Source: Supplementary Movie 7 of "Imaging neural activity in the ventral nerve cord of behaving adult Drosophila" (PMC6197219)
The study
The authors open the dorsal thorax of adult female flies and use 2-photon microscopy to record neurons of the ventral nerve cord while the tethered fly moves its legs on an air-supported foam ball.

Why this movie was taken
It records the left and right dorsal Moonwalker Ascending Neurons (dMANs), which project from the nerve cord to the brain, in one fly (MAN>GCaMP6s; tdTomato). Top left: raw coronal sections of the two axons in the cervical connective, outlined in white; GCaMP6s (cyan) brightens when calcium rises, tdTomato (red) is an activity-independent reference. Bottom left: camera view of the fly on the ball. Right: traces of %ΔR/R (GCaMP6s/tdTomato ratio change) for the right and left neurons, then forward, sideways and rotational velocity calculated from ball movement; the vertical dashed line appears to mark the current time. The printed clock runs from 168.76 to 202.10 s. No scale bar.

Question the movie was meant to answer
How, if at all, does the activity of the left and right dMANs relate to each other and to what the fly is doing?

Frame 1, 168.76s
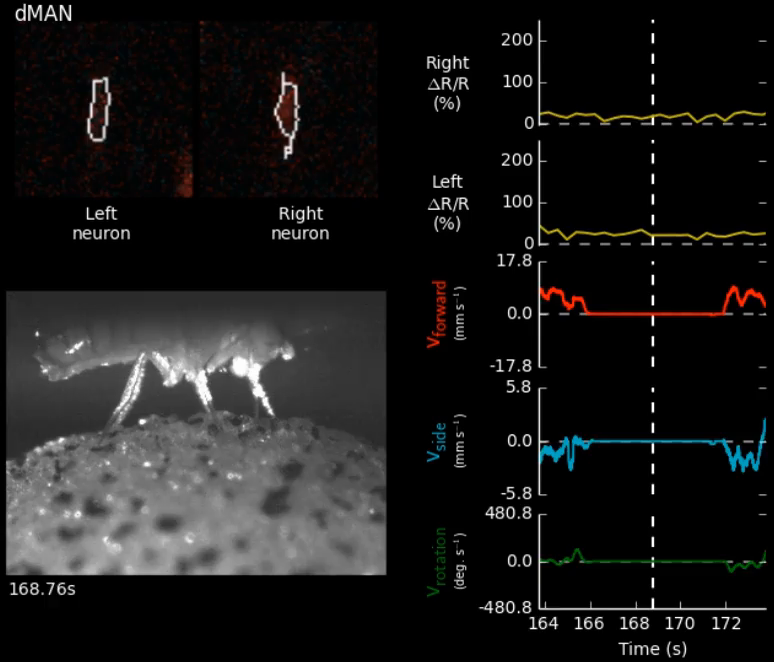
The two dorsal Moonwalker Ascending Neurons are at a low calcium baseline while the fly stands still. This left-right pair sends axons from the ventral nerve cord, which houses the leg motor circuits, through the neck connective to the brain, so it can report on the body's state or actions. In earlier activation work, moonwalker ascending neurons were linked to backward walking, probably by suppressing forward walking. Spiking lets calcium into the axon, where GCaMP6s brightens over tens to hundreds of milliseconds and fades more slowly; dividing by tdTomato cancels much of the apparent change caused by tissue movement. The recording asks whether the two cells fire together, and with which behaviour.

Now the fly's legs are planted on the ball and all three velocities are zero. Both axons are faint, with mainly tdTomato visible, and both ratios hover near 20%, so neither cell shows a clear calcium event, though sparse spiking could go undetected. The plotted window also covers forward walking that ended near 166 s and another bout starting near 172 s, at up to roughly 9 mm/s. Neither ratio shifts clearly at the stop or the restart, an early hint that forward walking alone does not strongly drive these neurons.

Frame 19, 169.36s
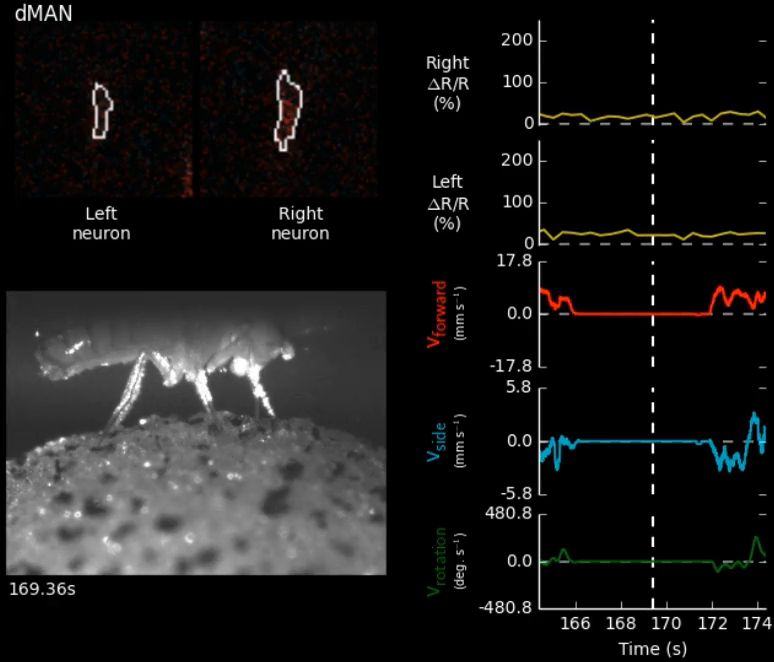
Both dMANs stay at their low calcium baseline as the fly keeps standing, with its legs planted and all three velocities at zero. Both ratios remain near 20%, and the axons still show mostly faint tdTomato. Their outlines change because each coronal section is traced anew, not because the axons change shape. Quiet standing therefore gives no sign of recruiting either cell.

The traces now extend far enough to show a sharp turn in the upcoming walking bout. Near 174 s, rotation peaks at roughly 250° per second and sideways velocity swings from negative to positive while the fly still moves forward. Neither dMAN shows a clear transient there, and no left-right difference stands out from the baseline fluctuation. If these cells signalled turning, I would expect one or both to rise, so this single turn weakly argues against that role. GCaMP6s lag and sparse spiking leave room for a small or delayed response.

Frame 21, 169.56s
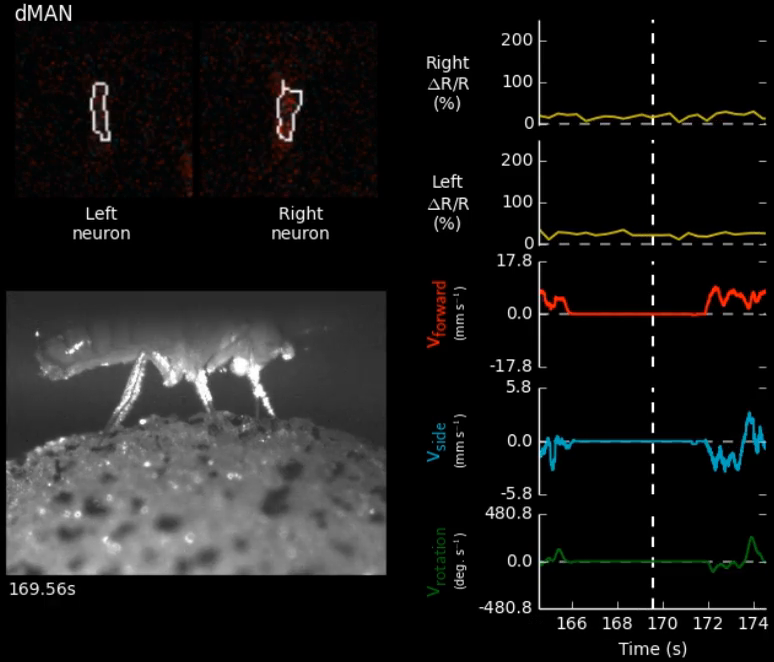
Neither dMAN visibly changed over this 0.2 s. The fly still stands with the same legs planted and all three velocities at zero, and both ratios stay near 20%. That is what we would expect if quiet stance gives these neurons little excitatory drive.

The newly revealed end of the coming turn adds a little. Rotation falls back to about zero by roughly 174.5 s while forward walking continues at about 8 mm/s, so the fly makes a brief turn within a continuing walk rather than stopping. The left neuron remains flat through it, and the right one only dips slightly at the end, within its usual fluctuation. With about half a second now plotted after the rotation peak, a strong GCaMP6s response should have begun to show. A large turn-locked signal therefore looks less likely, though a weak one could still be hidden.

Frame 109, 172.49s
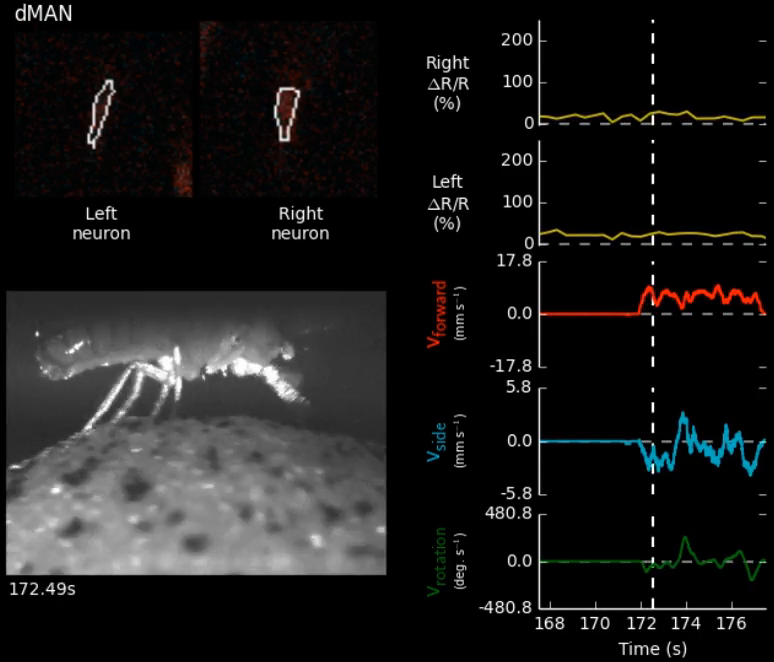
The leg motor circuits switch from holding a stance to driving forward walking, yet both dMANs stay near their low calcium baseline. The fly keeps its legs planted until at least 171.56 s. By 171.96 s the legs have changed configuration, with a foreleg off the ball, and forward speed climbs to about 9 mm/s within a few tenths of a second. Descending commands from the brain probably engage stepping circuits in the nerve cord here, but neither axon gains obvious GCaMP6s signal. The right ratio rises from about 10% to nearly 30% around walking onset and the left barely moves. Such a small change resembles the fluctuations during standing, so weak drive remains possible but unproven.

The newly plotted end of the bout shows a second turn, opposite to the first, near 177 s, reaching roughly −190° per second before forward speed falls to zero. Neither cell visibly rises by the trace's end, which weakens a role for either dMAN in signalling one turn direction, though a delayed response could still follow.

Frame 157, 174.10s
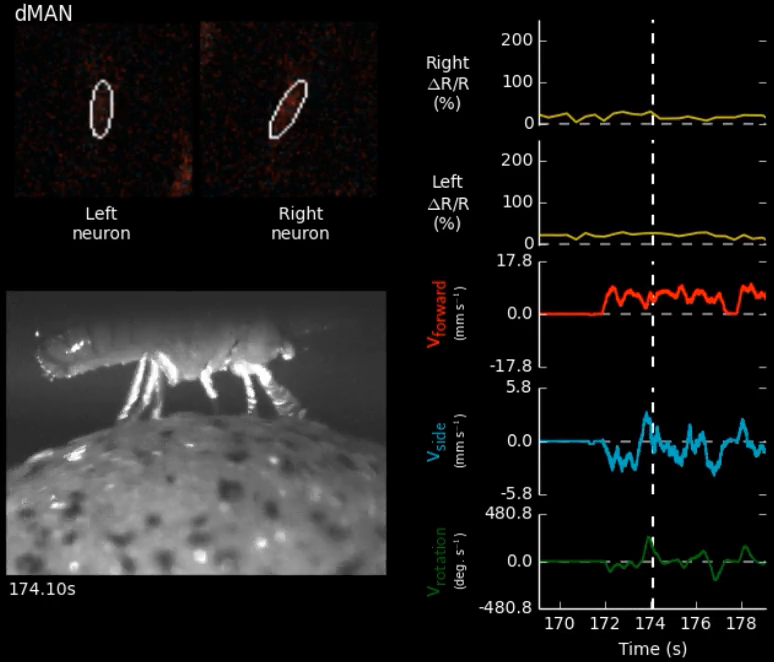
The leg motor circuits now sustain rhythmic forward stepping and steer the fly through its sharp turn, while both dMANs stay near baseline. The legs repeatedly exchange stance and swing, with forelegs reaching forward and hind legs pushing back. At 173.83 s one hind leg is stretched far behind the body, as forward speed dips to about 2 mm/s and rotation nears its 250° per second peak. That long reach probably reflects unequal stepping on the two sides, which would turn the body, though one side view cannot prove it. Neither axon gains obvious GCaMP6s signal, so sensory feedback from vigorous stepping does not appear to drive these cells strongly.

The trace now also covers about 2 s after the opposite turn near 177 s, a pause of roughly half a second, and a restart near 178 s. The right ratio stays near 20% and the left between about 10 and 20%, so the large delayed turn response left open earlier did not appear.

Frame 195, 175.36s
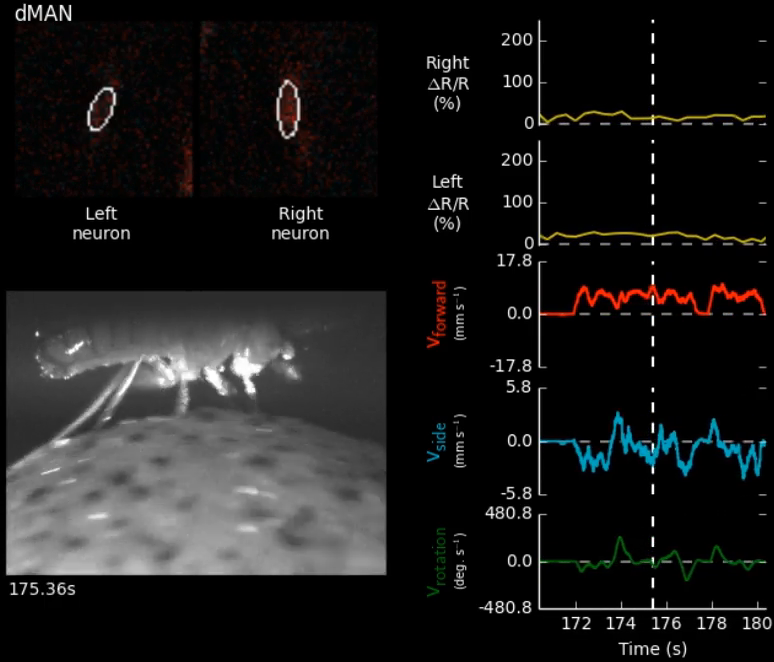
The nerve cord's stepping circuits bring the fly out of its sharp turn and into faster, straighter walking, and neither dMAN is recruited. Rotation settles to near zero, while forward speed recovers from the turn and reaches about 9 mm/s at the current time. The hind legs repeatedly sweep from beneath the body to far behind it, probably supplying much of the push, as the forelegs lift and reach ahead. This straighter course probably reflects more even stepping on the two sides.

Both axons still lack obvious GCaMP6s signal. The right ratio falls from nearly 30% to about 15% just after the turn while the left stays near 20–25%, but this difference is within earlier fluctuation. Turning and straight walking therefore look much alike to these cells.

The newly plotted trace shows forward speed dropping to about zero near 180.3 s, with no clear calcium rise by its end. A response to that stop could still follow.

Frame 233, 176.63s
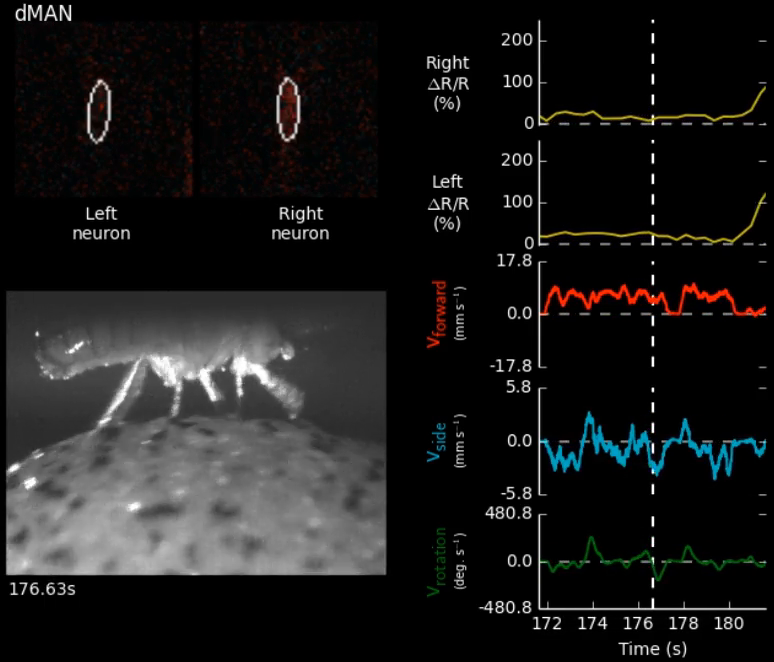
The nerve cord's stepping circuits keep the fly walking but shift its course, while both dMANs remain at baseline. Forward speed falls from about 9 to 5 mm/s. Rotation builds to roughly 100° per second near 176.4 s, then reverses into the opposite turn, probably as the balance of left and right stepping changes. The forelegs still alternate between planting and reaching ahead, yet neither axon gains visible GCaMP6s signal.

The newly plotted trace brings the first clear calcium event, and it is shared. After forward walking stops near 180.2 s, both ratios climb together, slowly and then steeply, to about 120% on the left and 90% on the right by 181.6 s. Similar timing suggests common input or coupling between the two cells. Stopping alone probably cannot explain it, because the brief halt near 177.5 s brought no rise. The ball makes only small movements during the climb, so the trigger may be the longer pause or some leg or body action not yet shown.

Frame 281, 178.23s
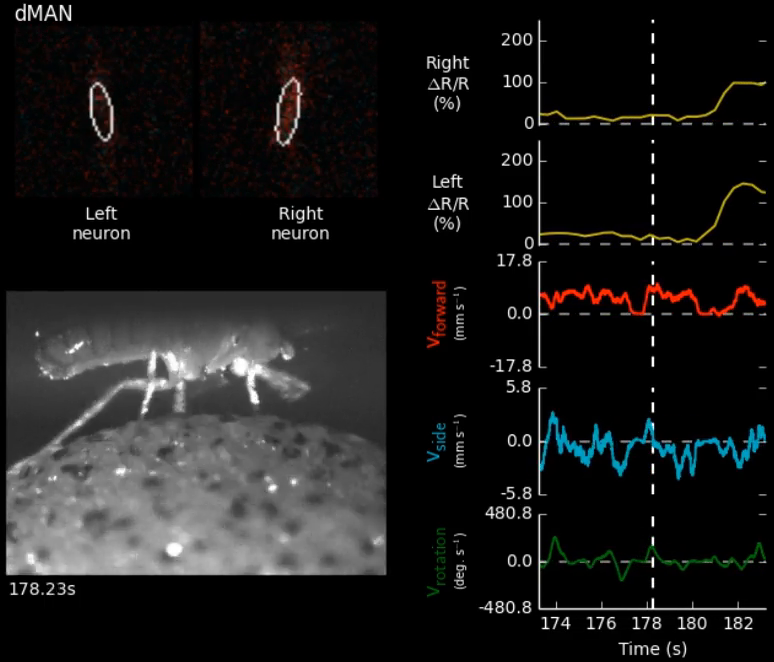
The nerve cord's stepping circuits carry the fly through the opposite turn, a brief halt and a restart, and neither dMAN is recruited by any of them. Rotation reaches about −190° per second near 176.9 s as the legs keep stepping. The fly then stops, with its legs in nearly the same stance at 177.43 and 177.70 s. By 178.23 s it is walking at about 9 mm/s and turning the other way, with one hind leg stretched far back and a foreleg reaching forward. Both ratios stay near 20%, so stopping briefly, by itself, does not excite these cells.

The newly plotted trace shows the later shared event outlasting its pause. The left neuron peaks near 145% around 182.2 s and begins to fall, while the right holds near 100%, even though forward walking resumes from about 181.5 s. Forward walking therefore does not quickly abolish the signal. The plateau probably reflects continued spiking, slow GCaMP6s decay, or both; the height difference need not mean unequal firing.

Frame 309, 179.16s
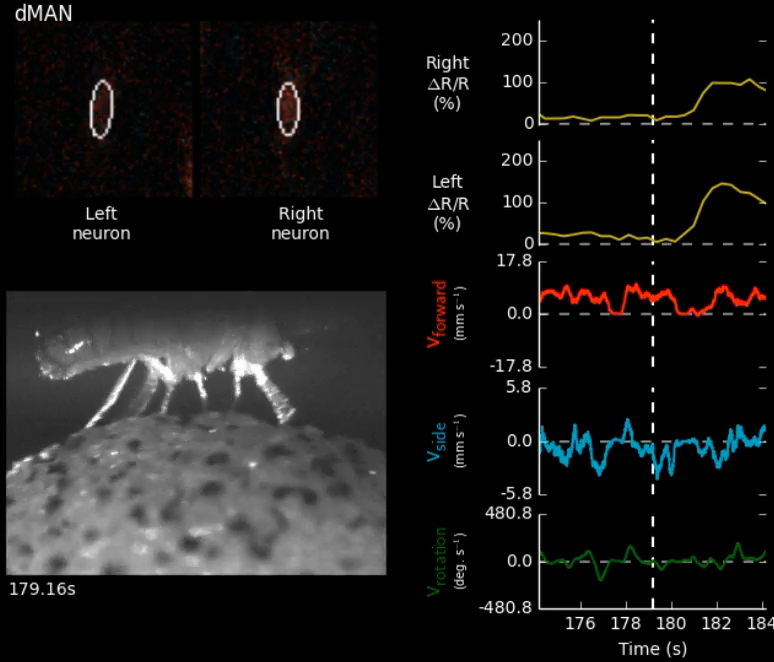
The nerve cord's stepping circuits bring the fly out of its turn into a slower walk with sideways drift, and neither dMAN is recruited. Forward speed eases from about 9 to 6 mm/s and rotation falls to near zero, while sideways velocity turns negative, probably because the legs push unevenly across the body. The forelegs keep lifting, reaching and planting as a hind leg trails behind. Both axons remain faint, and the ratios dip to about 10%, within earlier fluctuation.

The newly plotted trace shows the later shared event ebbing during continued walking. The right ratio stays near 100% until about 183.4 s, then falls to about 80%, while the left has slipped from 145% to about 100% by 184.1 s. GCaMP6s decay alone should not hold the right signal level for over a second, so calcium probably kept entering that axon after walking resumed. The left decline could reflect tapering spiking, indicator decay, or both. The event is therefore shared in onset but not identical in time course.

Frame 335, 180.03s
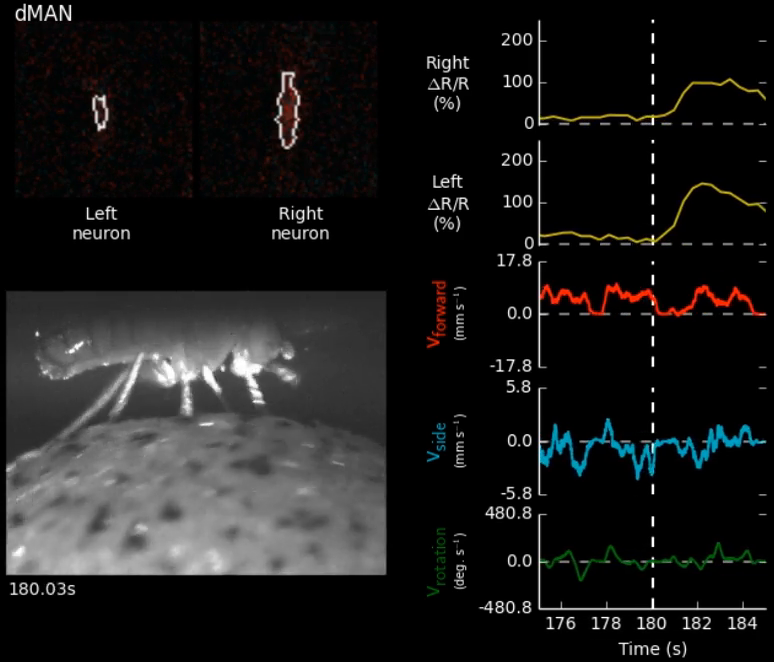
The nerve cord's stepping circuits are still driving forward walking at about 5-6 mm/s, and both dMANs remain unrecruited just before their shared calcium event. The legs keep cycling: a foreleg reaches, plants and swings again while the hind legs push far behind the body. Sideways velocity makes two brief swings to about −4 mm/s with little rotation, probably from uneven leg pushes. Neither axon gains GCaMP6s signal, with the left near 10% and the right near 20%, so drift during walking does not excite them either. Forward speed is only now starting to fall, which places the coming rise at or after the stop rather than before it, within the coarse sampling of the ratios.

The newly plotted trace shows the fly stopping again near 184.5 s as the right falls to about 60% and the left to about 80%. The new stop has not yet re-excited either cell, again suggesting that halting alone is not the trigger, though a delayed response could follow.

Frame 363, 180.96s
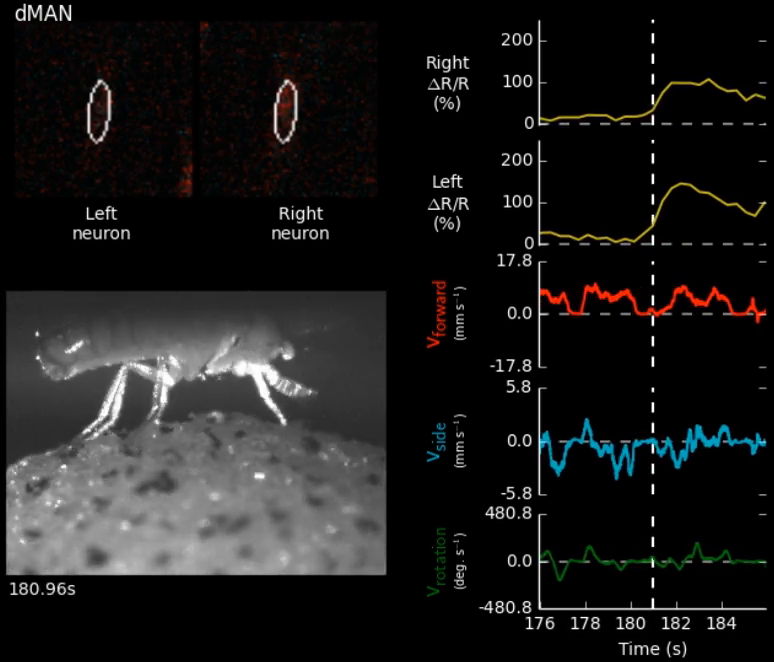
Both dMANs begin their shared calcium rise as the nerve cord's motor circuits stop forward walking and then abruptly reset the fly's posture. Forward speed reaches zero by about 180.3 s. One foreleg finishes reaching and is planted by about 180.5 s, the legs then stay almost still until about 180.8 s, and by 180.96 s both hind legs are drawn in toward the body and one foreleg is raised, with little ball movement. This differs from the brief halt near 177.5 s, when stance hardly changed and neither cell responded.

The ratios stay within their baseline range until about 180.6 s and reach about 45% on the left and 35% on the right by 180.96 s. The rise therefore falls close to the postural reset, but with one ratio sample about every 0.4 s the order cannot be resolved, and a motor state building during the pause could drive both. The axons show little obvious GCaMP6s gain, and their outlines change mid-rise, so early size is uncertain.

The newly plotted trace shows a short forward burst, then a brief backward movement near 185.6 s. The left rebounds from about 70% to 100%, the right only slightly, hinting at weaker, unequal renewed drive.

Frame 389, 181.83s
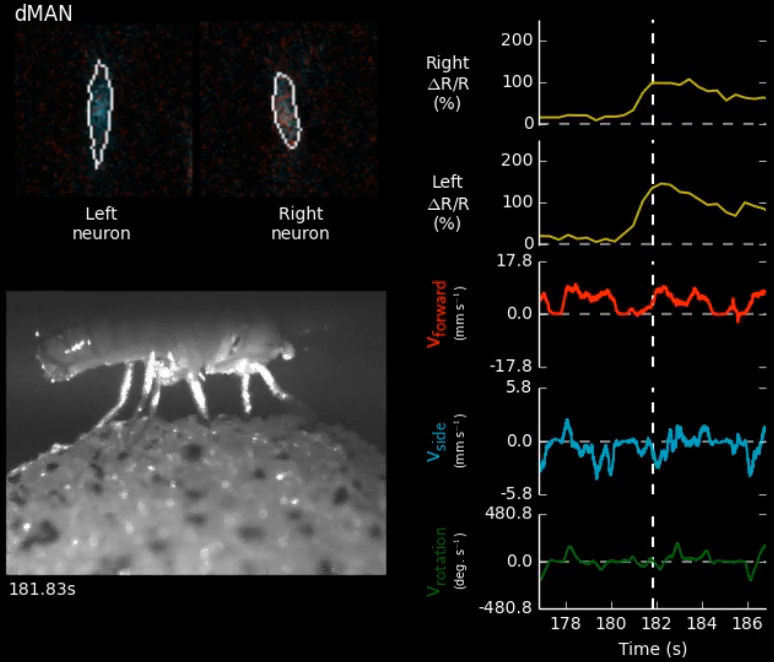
Both dMANs are now strongly active, and their calcium keeps climbing while the fly makes a combined leg and abdomen movement and then returns to forward walking. Between 180.96 and 181.83 s the left ratio rises from about 45% to nearly 140% and the right from 35% to 100%. GCaMP6s becomes obvious in the left axon by 181.43 s and more modest in the right, so the shared event no longer depends on the ratio traces alone.

The forelegs keep reaching and replanting with the hind legs drawn in, and the tip of the abdomen pushes downward from about 181.0 to 181.8 s, which it did not do during the earlier walking or halts. The shared calcium rise therefore accompanies a whole-body postural change, not leg movement alone. Pushing against the ball is one possible reading; later recordings found moonwalker ascending neurons active during ball pushing and backward walking (PMC10076225), but no force is measured here.

The ball stays almost still until about 181.3 s; the legs then begin pushing it backward, and forward speed reaches roughly 5 mm/s. The rise precedes this restart, so walking is unlikely to have triggered it. Continued spiking or indicator lag could explain why the later climb overlaps walking.

In the newly plotted trace, the left falls from its rebound to about 85% as walking resumes near 186 s, while the right stays near 60%, suggesting brief renewed drive, mainly on the left.

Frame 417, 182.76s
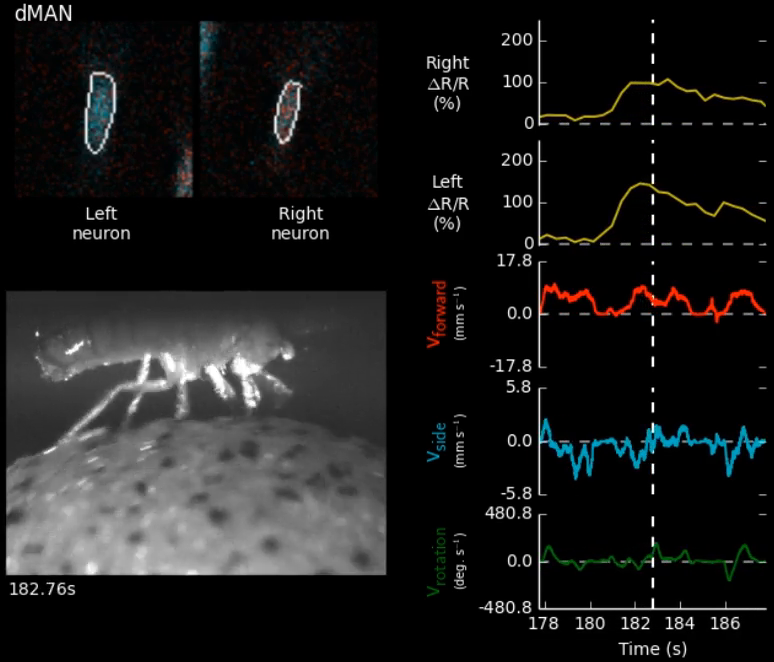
Both dMANs reach the top of their shared calcium event while the nerve cord's stepping circuits drive ordinary forward walking. The left ratio crests near 145% at about 182.2 s and starts to fall, while the right stays near 100%. Calcium entry and clearance are therefore probably close to balance, with GCaMP6s lag smoothing the peak.

Forward speed climbs to about 9 mm/s, then eases to about 4 mm/s as a turn begins. The forelegs swing ahead and the hind legs trail far back, much as they did near 175 s, when both cells were at baseline. Similar stepping thus accompanies very different calcium levels, so the signal does not simply track gait or speed; it more likely carries over from whatever happened during the preceding pause.

In the newly plotted trace, both signals keep falling, to about 55% on the left and 45% on the right by 187.7 s. Walking at about 8 mm/s and another sharp turn fail to re-excite either cell.

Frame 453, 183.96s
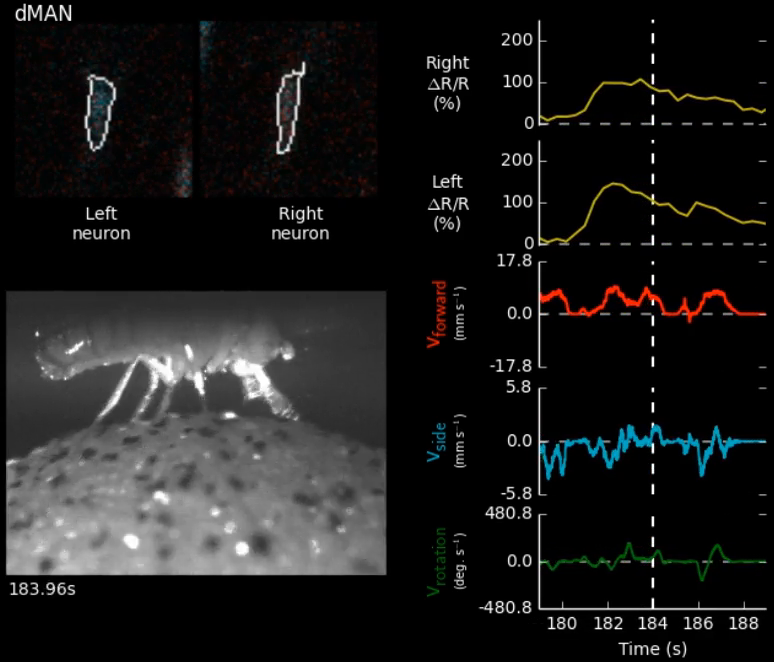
Calcium is now draining from the left dMAN, while the right holds its level longer, as the nerve cord's stepping circuits carry the fly through a turn and a forward acceleration. The left ratio falls from about 140% to 105%, and the GCaMP6s in its axon dims but stays visible. The right stays near 100%, edges to about 108% at 183.4 s, then drops below 90%. That small bump follows the turn, which peaks near 190° per second, but is no larger than earlier fluctuation. The slow, uneven decline probably combines tapering spiking with indicator decay. The legs keep cycling normally, and forward speed rises from about 4 to 9 mm/s before easing, without reversing the left's fall.

The newly plotted trace shows the fly still from about 187.8 s to at least 189 s, while the right sinks to about 35% and the left levels near 50%. This pause already matches the roughly one-second pause that accompanied the large rise, so pause length alone now looks an unlikely trigger; the leg and abdomen movements made at the first event remain a better candidate.

